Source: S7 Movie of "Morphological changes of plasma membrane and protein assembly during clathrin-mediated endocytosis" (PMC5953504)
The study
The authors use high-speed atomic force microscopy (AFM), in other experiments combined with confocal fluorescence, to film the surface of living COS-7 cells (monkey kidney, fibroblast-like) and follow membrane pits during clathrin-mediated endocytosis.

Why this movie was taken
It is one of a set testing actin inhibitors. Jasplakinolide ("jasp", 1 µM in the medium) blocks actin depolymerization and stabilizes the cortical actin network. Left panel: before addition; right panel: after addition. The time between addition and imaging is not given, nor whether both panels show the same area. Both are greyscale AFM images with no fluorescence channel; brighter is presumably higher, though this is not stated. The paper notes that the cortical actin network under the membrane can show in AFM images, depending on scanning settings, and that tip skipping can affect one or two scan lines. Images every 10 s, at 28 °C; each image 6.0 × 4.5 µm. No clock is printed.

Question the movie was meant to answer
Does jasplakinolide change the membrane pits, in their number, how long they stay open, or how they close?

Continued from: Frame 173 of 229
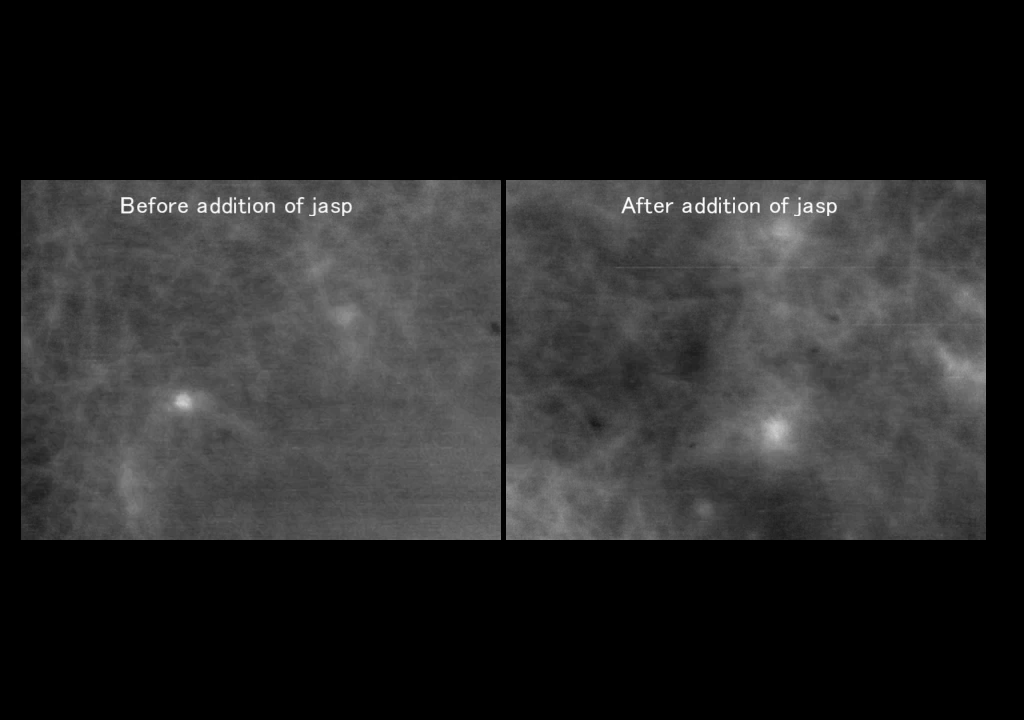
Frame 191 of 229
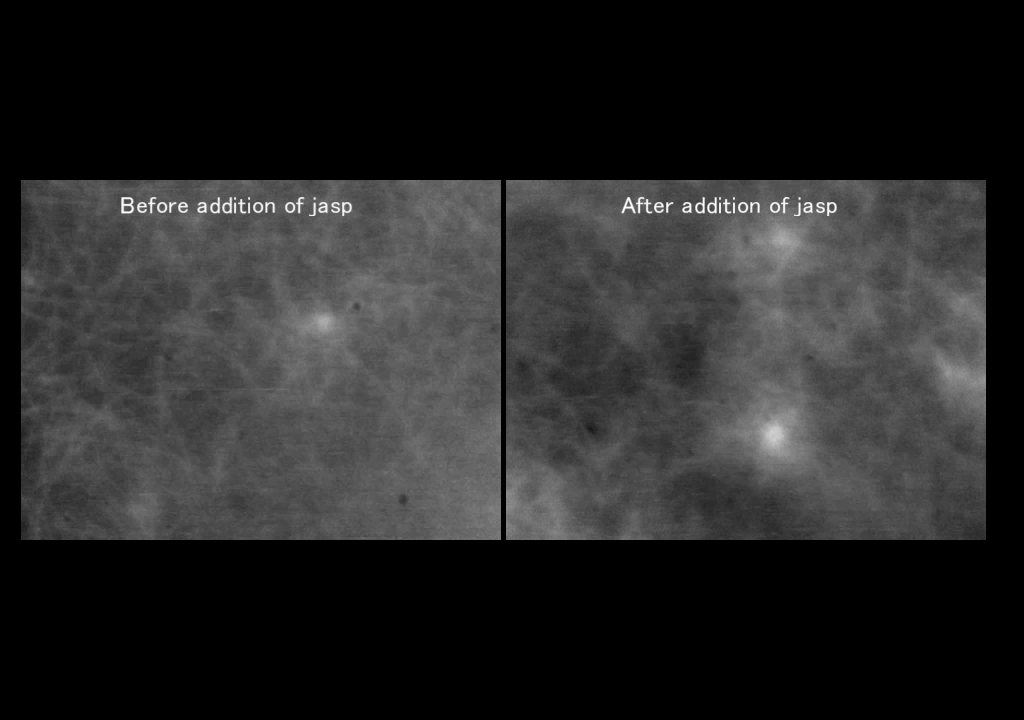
The untreated cell uses one site at its right edge repeatedly. A pit there deepens from about 1,690 s into one of the darkest of the movie, is replaced by a small raised spot at 1,800 s and is gone by 1,810 s; a faint opening is back at the same place by 1,880-1,900 s, consistent with an endocytic hotspot. Another pit, below the mound, has a raised flank at 1,770 s, is covered at 1,780-1,790 s and is lost by 1,800 s. The mound left of centre disperses between about 1,750 and 1,780 s and leaves no opening. About 0.6 µm from it, a faint opening gives way to a raised spot at 1,780-1,800 s and a faint opening again. New pits open at lower right by 1,840 s and beside the central patch by 1,870 s, both still open at 1,900 s.

In the treated cell, the opening left of the focus has lasted all 1,900 s. A raised surround near 1,810 s does not close it, which fits a stalled pit but also a stable gap in moving mesh. The openings above and right of the focus, at upper right and beside the focus also remain, though the last is faint, so no pit is clearly lost here.

The untreated central patch migrates about 0.3 µm as it compacts, while the treated focus keeps its place in its slowly shifting field.

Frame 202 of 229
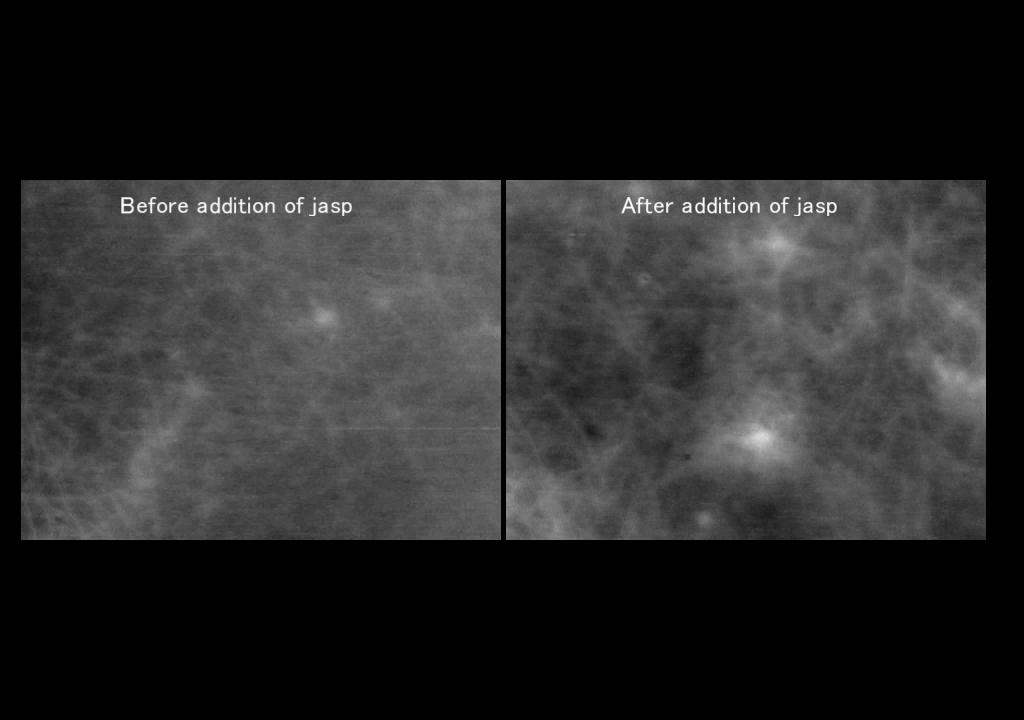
The untreated cell turns over many pits while its cortex reorganizes quickly. The reused right-edge pit is covered by a raised spot at 1,980-2,000 s, its second such cycle in 200 s. The pit beside the central patch is a raised spot at 1,930 s and gone by 1,950 s. Left of the patch, a pit open from 1,960 s gives way to a small raised spot at 2,010 s, and another, below it, is raised at 1,980-2,000 s and then gone. Three more, at lower right, left of the patch and near the bottom, close by 1,920, 1,970 and 2,000 s with no swelling caught. Filaments at lower left sharpen, then a ridge several micrometres long gathers by about 1,970 s, broadens and has shortened by 2,010 s. Myosin bundling or a passing wave of actin assembly could do this.

The treated cell swells a pit shut: an opening at upper left, distinct at 1,950-1,990 s, becomes a small ring-like raised spot at 2,000-2,010 s. Swelling thus survives jasplakinolide, though far fewer pits cycle here than in the untreated cell. The long-lived left opening has lasted all 2,010 s. A raised spot that had come and gone at the bottom since about 1,600 s returns. The focus spreads, and its peak shifts about 0.15 µm relative to the openings.

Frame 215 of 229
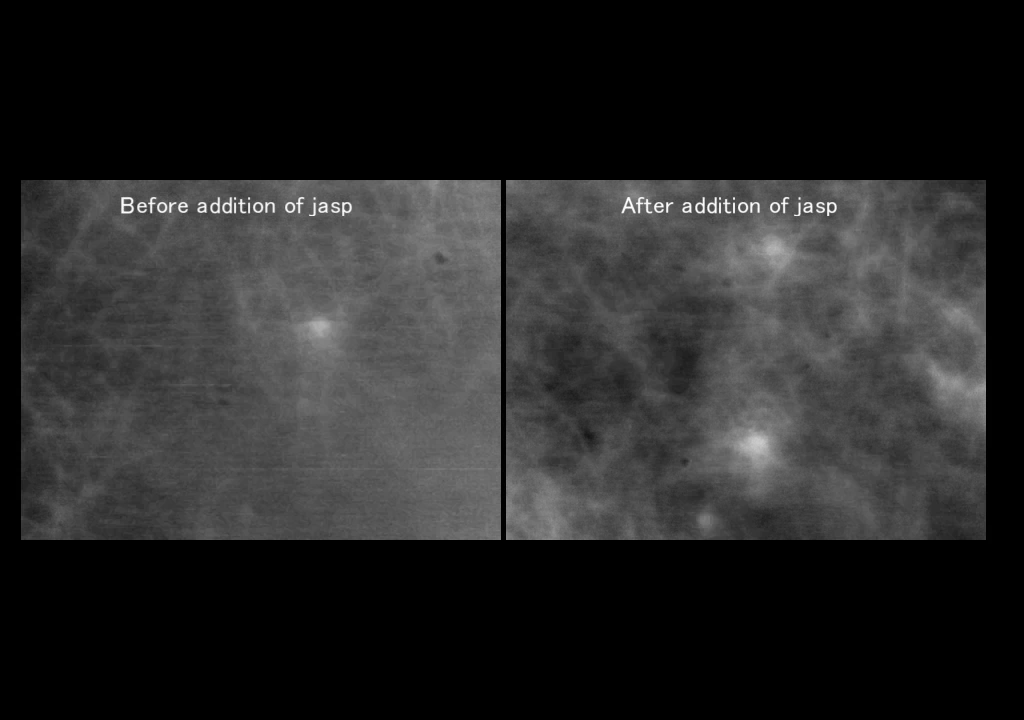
The untreated cell opens and loses a pit quickly. Near the bottom edge, an opening is present from 2,060 s, deepest at about 2,100 s and gone by 2,140 s, with no swelling caught. At the top edge, a pit seen at about 2,080 s is covered by a bright raised spot at 2,100-2,130 s. Another pit, at upper right, visible since about 2,070 s, is still open and more distinct.

In the treated cell, the raised spot over the upper-left pit fades by 2,060 s and no opening returns by 2,140 s, supporting real closure with jasplakinolide. Near the upper-left edge, a new pit is dark at 2,020-2,050 s, disappears, is back at the same place at 2,100-2,120 s, and gives way to a small raised spot at 2,130 s. Its first closure was therefore incomplete, or the site was reused; each opening lasts only about 30 s. The long-lived left opening has lasted all 2,140 s, and the small one beside the focus is distinct again. The bottom raised spot fades, then reappears at the same site, perhaps through repeated local actin assembly.

The untreated ridge disperses within 20 s, while its central patch persists and spreads; the treated focus stays largely in place among the openings.

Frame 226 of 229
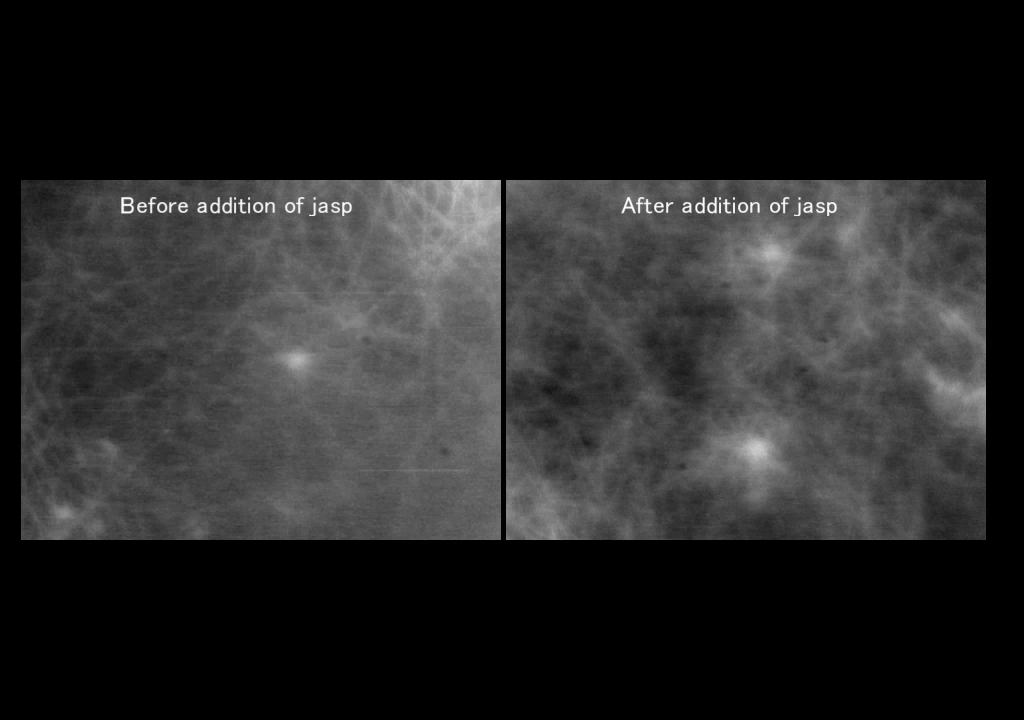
The untreated cell closes a pit through a rapid swelling. Its upper-right pit, open for about 100 s, gains a bright raised flank at 2,170 s, is covered at 2,180 s and is gone by 2,200 s, again consistent with a short burst of branched actin. A bottom pit, clear at 2,180-2,220 s, is nearly lost by 2,230 s with no swelling caught. From 2,240 s, small openings form at lower right and right of the central patch.

A dense filament mesh appears at upper right by about 2,210 s, and the central patch shifts roughly 0.5 µm by 2,250 s. The new openings do not shift with it, so local actin and myosin remodelling explains this better than drift.

In the treated cell, the left opening has lasted all 2,250 s, and those at upper right, above and right of the focus and beside it remain. The bottom raised spot flattens by 2,250 s and a patch rises at upper right. The focus and openings continue their slow common shift, now about 1 µm since the start. The cortex is therefore more persistent than the untreated one without being frozen, as expected if jasplakinolide slows turnover.

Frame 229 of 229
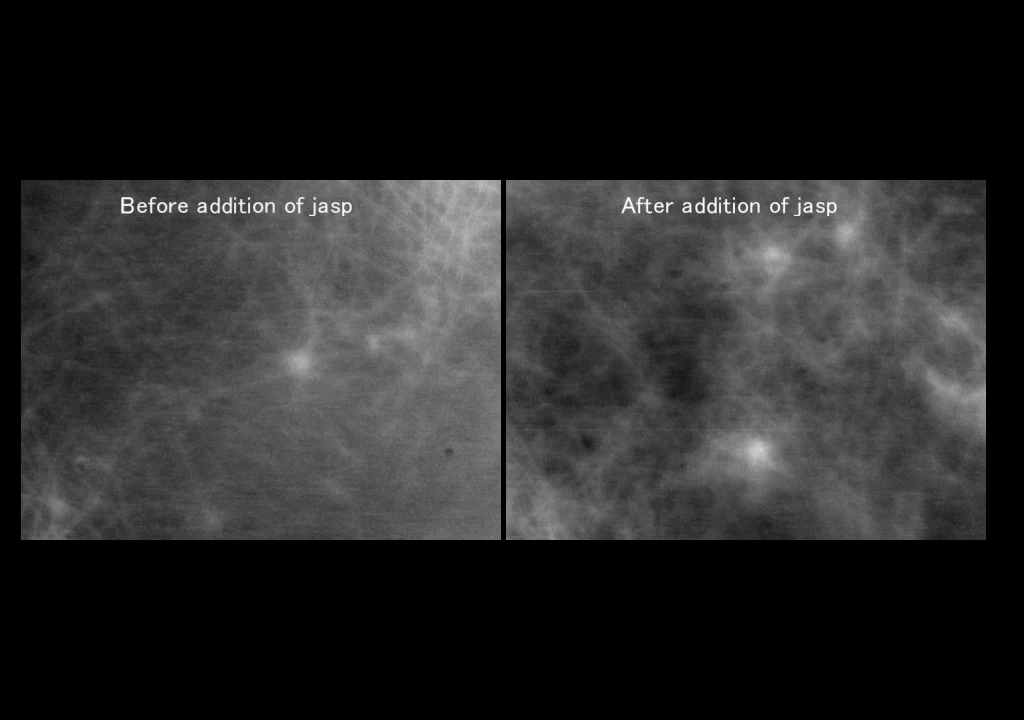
The untreated cell closes a pit from one side, in consecutive images. The new opening right of the central patch, faint at 2,250 s, is deeper at 2,260 s with membrane raised on one flank. By 2,270 s a bright swelling covers it, and by 2,280 s that is subsiding. Such one-sided bulges account for about 70% of closures in COS-7 cells and depend on N-WASP and Arp2/3 (PMC10393992), so branched actin probably pushes membrane across this pit within about 10 s. At one image every 10 s, some closures seen here without a swelling could simply have been missed. The lower-right pit stays open.

In the treated cell, the left opening has lasted the whole movie, and the one beside the focus is still there. A raised focus sharpens at upper right, so actin can still gather locally.

Overall, jasplakinolide permits pits to open and some to swell shut, but the treated field cycles far fewer pits, and about five narrow openings persist for most or all of the movie. These may be stalled pits or stable gaps in the mesh. Without clathrin labelling and known matching areas, this movie alone cannot establish an average effect.

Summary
Clathrin and its adaptors bend the plasma membrane into pits, dynamin cuts the neck, and branched actin is known to help closure. The untreated cell opened about 30 compact pits, lasting roughly 20-150 s, and most were replaced at the same place by a brief raised swelling: for example at about 100-230, 750-860, 1,150-1,290, 1,530-1,590, 1,690-1,810 and 2,070-2,200 s. At 2,250-2,280 s, membrane rose on one flank of a pit, covered it within about 10 s, then subsided. Its cortical mesh, patches and ridges, probably actin, gathered and dispersed within tens of seconds to minutes.

With jasplakinolide, pits still came and went at about eight sites, and swellings followed openings at about 20-80, 600-690, 1,950-2,050 and 2,100-2,130 s. But about five narrow openings persisted: those left of the central focus and at upper right from the first image to the end, one above and right of the focus from about 400 s, one near the top edge from about 300 s, and one beside the focus that faded for long stretches and returned. All moved together by about 1 µm over the movie, so the view drifts or the stabilized cortex glides as a sheet. The focus persisted too, shifting at most about 0.5 µm relative to them.

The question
The movie answers partly. Jasplakinolide does not abolish pit opening or closing, and some closures still involve swelling (frames 3-9, 61-70 and 195-207). Untreated closure is clearest in frames 226-229. Number: about 30 transient pits before against about eight treated sites in equal time and area. The sharper treated mesh hides some pits, but not enough to explain a threefold difference. Lifetime is split: treated pits that do close last tens of seconds, like untreated ones, whereas five openings last from several hundred to over 2,200 s. No untreated opening here does so, the longest in two other pre-drug fields of the study was about 280 s, and pits in COS-7 cells were reported to last 40 to about 300 s (PMC10393992). This fits fewer pits cycling and some stalling when actin cannot turn over. However, each condition is a single field, drug exposure and matching of areas are unknown, and no clathrin label tells stalled pits from mesh gaps.

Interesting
1. About five treated openings persist, roughly 100-140 nm wide, similar to untreated pits. They could be stalled clathrin pits, openings tied to flat lattices or cortical gaps. In other cells branched actin assembles mainly at stalled endocytic sites (PMC9217951), so actin that cannot turn over might fail to rescue them. Confidence: high that they persist, low about identity. Test: simultaneous AFM and fluorescent clathrin and dynamin, then jasplakinolide washout or Arp2/3 inhibition.

2. A raised focus persists throughout treatment, while untreated patches usually disperse or relocate. Jasplakinolide may stabilize an actin aster against turnover or myosin remodelling. Confidence: moderate for the contrast, low for cause. Test: AFM with an actin label, such as LifeAct, and photobleaching, with or without blebbistatin, in the same area before and after drug.

3. Untreated openings recur at earlier sites: near the centre (about 890-1,050 s) and at the right edge, where a pit swelled shut at 1,800 s and another at 1,980-2,000 s. Cortical structure may create endocytic hotspots. Confidence: low to moderate; chance or incomplete closure could explain it. Test: map clathrin and actin events over many cells, compare with randomized positions, and use a scission marker to distinguish reopening.

